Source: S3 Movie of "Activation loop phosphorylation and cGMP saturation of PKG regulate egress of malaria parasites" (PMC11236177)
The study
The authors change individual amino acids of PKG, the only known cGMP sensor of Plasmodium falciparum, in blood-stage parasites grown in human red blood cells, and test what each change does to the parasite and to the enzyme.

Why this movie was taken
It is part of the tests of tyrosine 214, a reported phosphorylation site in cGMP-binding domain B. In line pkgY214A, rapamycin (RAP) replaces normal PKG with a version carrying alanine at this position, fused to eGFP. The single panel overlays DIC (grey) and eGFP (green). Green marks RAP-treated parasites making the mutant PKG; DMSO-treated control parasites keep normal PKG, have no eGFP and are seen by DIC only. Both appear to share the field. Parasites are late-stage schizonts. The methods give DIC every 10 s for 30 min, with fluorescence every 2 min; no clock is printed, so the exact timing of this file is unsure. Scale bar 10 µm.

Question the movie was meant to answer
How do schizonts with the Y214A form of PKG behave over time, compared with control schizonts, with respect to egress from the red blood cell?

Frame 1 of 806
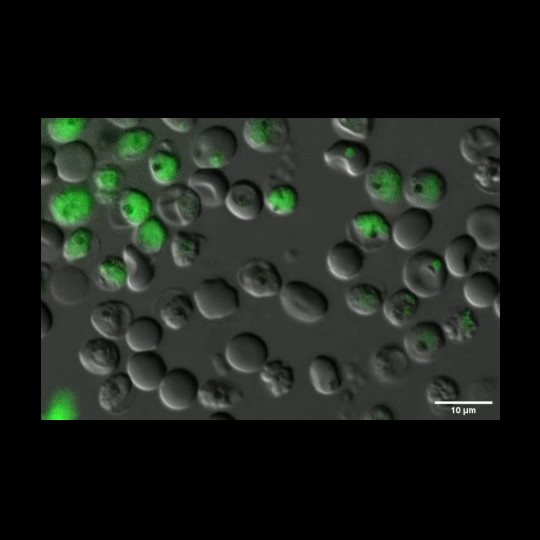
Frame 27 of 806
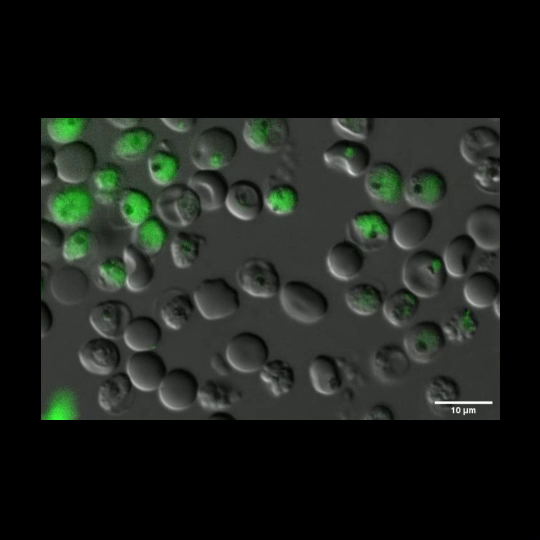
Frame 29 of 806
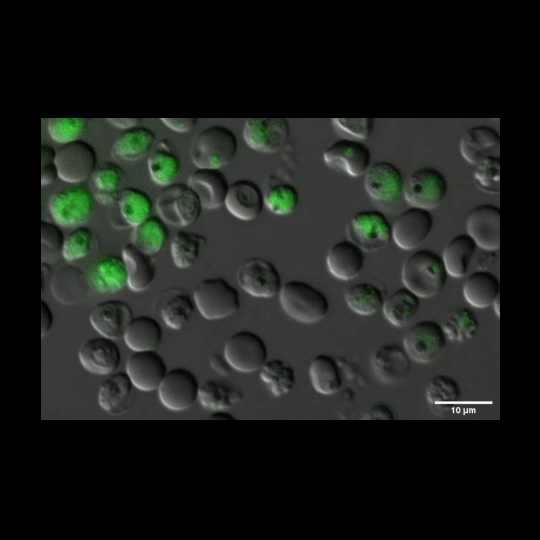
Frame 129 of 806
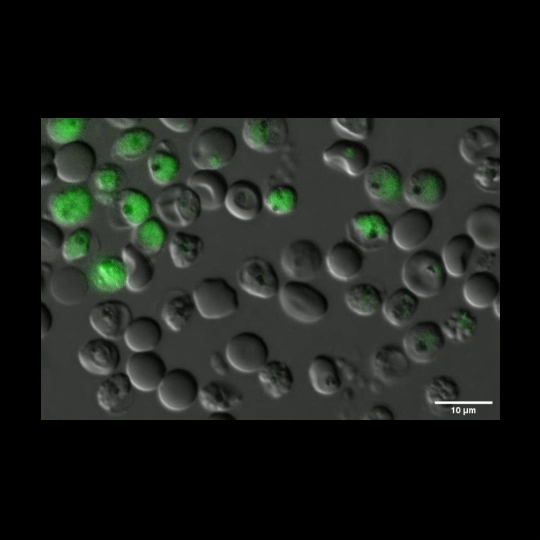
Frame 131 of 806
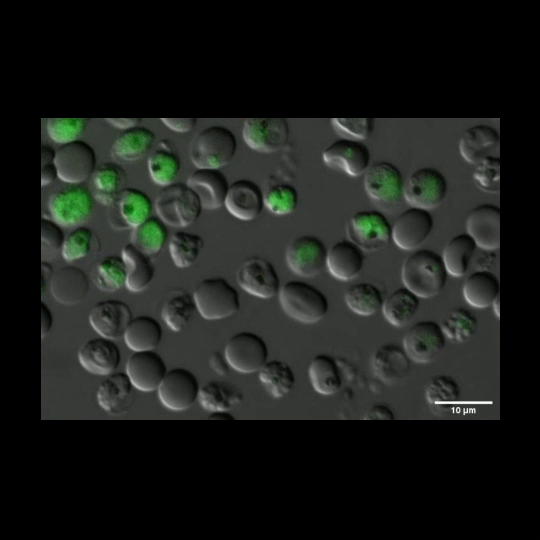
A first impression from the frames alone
A weakly eGFP-positive rosette of distinct merozoites stays together throughout. Seen: the merozoites are already distinct early, carry patchy eGFP near the centre and form an open rosette without a clear host rim; they rearrange slightly but do not disperse by 805. Inference: this could be a mutant parasite arrested after vacuole breakdown, a mutant that egressed before recording and stayed clumped, or a control with an autofluorescent residual body. The first would place a Y214A defect late in egress, and the second would mean that the block is leaky. It resembles the second control's rosette after egress, so stillness alone does not show arrest.

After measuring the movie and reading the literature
A faintly green parasite cluster never breaks apart
One clump of malaria daughter cells with a faint, fading green patch stays together for the whole movie, but similar lasting clumps occur in a control movie with normal kinase and in one non-green neighbour, so it says nothing firm about the mutation.

The tests that would name this parasite cannot be run: there is no membrane label, no genotype marker and no footage before frame 1. What follows concerns one cluster.

At the right of the Y214A movie lies a clump of separate merozoite-like bodies with a faint green patch. It is real. From frame 1 no host rim is visible in DIC, and by about frame 200 it is a rosette around a dark centre. Its diameter stays between 5.3 and 5.9 µm. Its texture shifts more than that of most intact cells but much less than in most freshly released clusters. It does not scatter.

Its green peak is 50 at frame 1, against 111 for a clear mutant schizont and 0 in three non-green cells. The patch fades almost to nothing, as other weak cells do, while bright cells stay visible. Bleaching plus a display cut-off probably explains this, so the fading carries no clear biology.

Look-alikes limit what can be read into it. In S1, whose green parasites carry normal PKG, the one rosette examined closely also stays clumped throughout. Of eight clusters or segmented schizonts zoomed on in S1, S2 and S7, chosen by eye, five lasted and three opened or released. In S3 one non-green control ruptured and kept a rosette of similar size to the end, but it was only one of four measured releases. A lasting cluster is therefore possible without the mutation, though not the usual outcome.

Weak green is also a poor label. One of the four releasing cells in S3 had a peak of 27, and an S6 schizont with weak central green released. Against an autofluorescence reading, all four releasing S3 cells were dimmer than the cluster, so low mutant PKG-eGFP remains quite possible.

My best reading, at about 65%, is a ruptured or degenerate clump unrelated to Y214A, with genotype open. A leaky mutant that egressed before filming (15%) and arrest after vacuole breakdown (12%) are not excluded. PKG acts upstream of vacuole rupture, and known later arrests show a filmed transition inside an intact red cell. All 11 in-place bright green blobs kept signal to the end, though Fig 1F shows by eye a faint SERA5 band in the RAP 60-min lane.

The passages read from the paper say only that Y214A parasites cannot egress. Clusters held by host membrane are known from SERA5-null parasites. The finding is genuine but ordinary, and does not change the paper's conclusion.

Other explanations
1. Control parasite with autofluorescent residual material (about 25%, counted inside the 65%). For: a central green remnant after one release in S6; a weak green schizont releasing in S3. Against: 4 of 4 releasing cells are dimmer than the cluster and 3 non-green cells read 0. No autofluorescence control exists.
2. Y214A mutant that leaked out before recording (about 15%). For: signal above those controls; Fig 1F by eye has a faint SERA5 band in the RAP 60-min lane. Against: 11 of 11 in-place bright eGFP blobs still carry signal at frame 805 (persistence of signal, not a direct egress score). One bright out-of-focus object at the lower left disappears from the green layer at frame 29; this is not an observed release.
3. Y214A mutant arrested after vacuole breakdown (about 12%). For: distinct bodies, slight motion. Against: no host rim seen; a similar cluster with normal PKG; PKG acts upstream of vacuole rupture. Not excluded, as no membrane is labelled.
4. Other causes, including a mixed or overlapping pair of cells (about 8%); untested.
Drift or file artefact: rejected for the cluster. Late fading is probably bleaching plus display cut-off.

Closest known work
Nearest: PMC5500368 (opened, passages). SERA5-null schizonts rupture and leave merozoite clusters held by residual host membrane. Same: clumped merozoites that do not scatter at once. Differs: rupture filmed, membrane labelled, gradual dispersal over minutes, another gene. Left as new: only that one look-alike of unknown genotype is present in the Y214A movie.
PMC8167364 (opened, passages): loss of SERA6 or MSA180 allows vacuole rupture but not red cell rupture; merozoites suddenly become visible and motile. Same: distinct unreleased merozoites. Differs: host membrane intact, transition filmed.
PMC3649973 (opened, passages): PKG drives SUB1 and AMA1 discharge, and vacuole rupture follows.
PMC12251206 (opened) and PMC4608996 (opened): no relevant cluster passage found.
Searches in checks listed no paper on clusters in a Y214A mutant.

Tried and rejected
Late loss of green as eGFP release: not supported, other weak cells fade alike. Stillness as proof of arrest: rejected, one non-green ruptured control keeps a similar rosette. Cluster unique to Y214A: rejected by S1. Green seated in the darkest body: not supported, the centroid lies several pixels from the darkest inner pixel. Red-cell reference in a check: discarded, misplaced. Counting rosettes by genotype: not possible because weak green cells cannot be assigned. A check ended with a memory error after its diameters and green steps; area fractions were rerun in a check, whose DIC step count was uninformative.

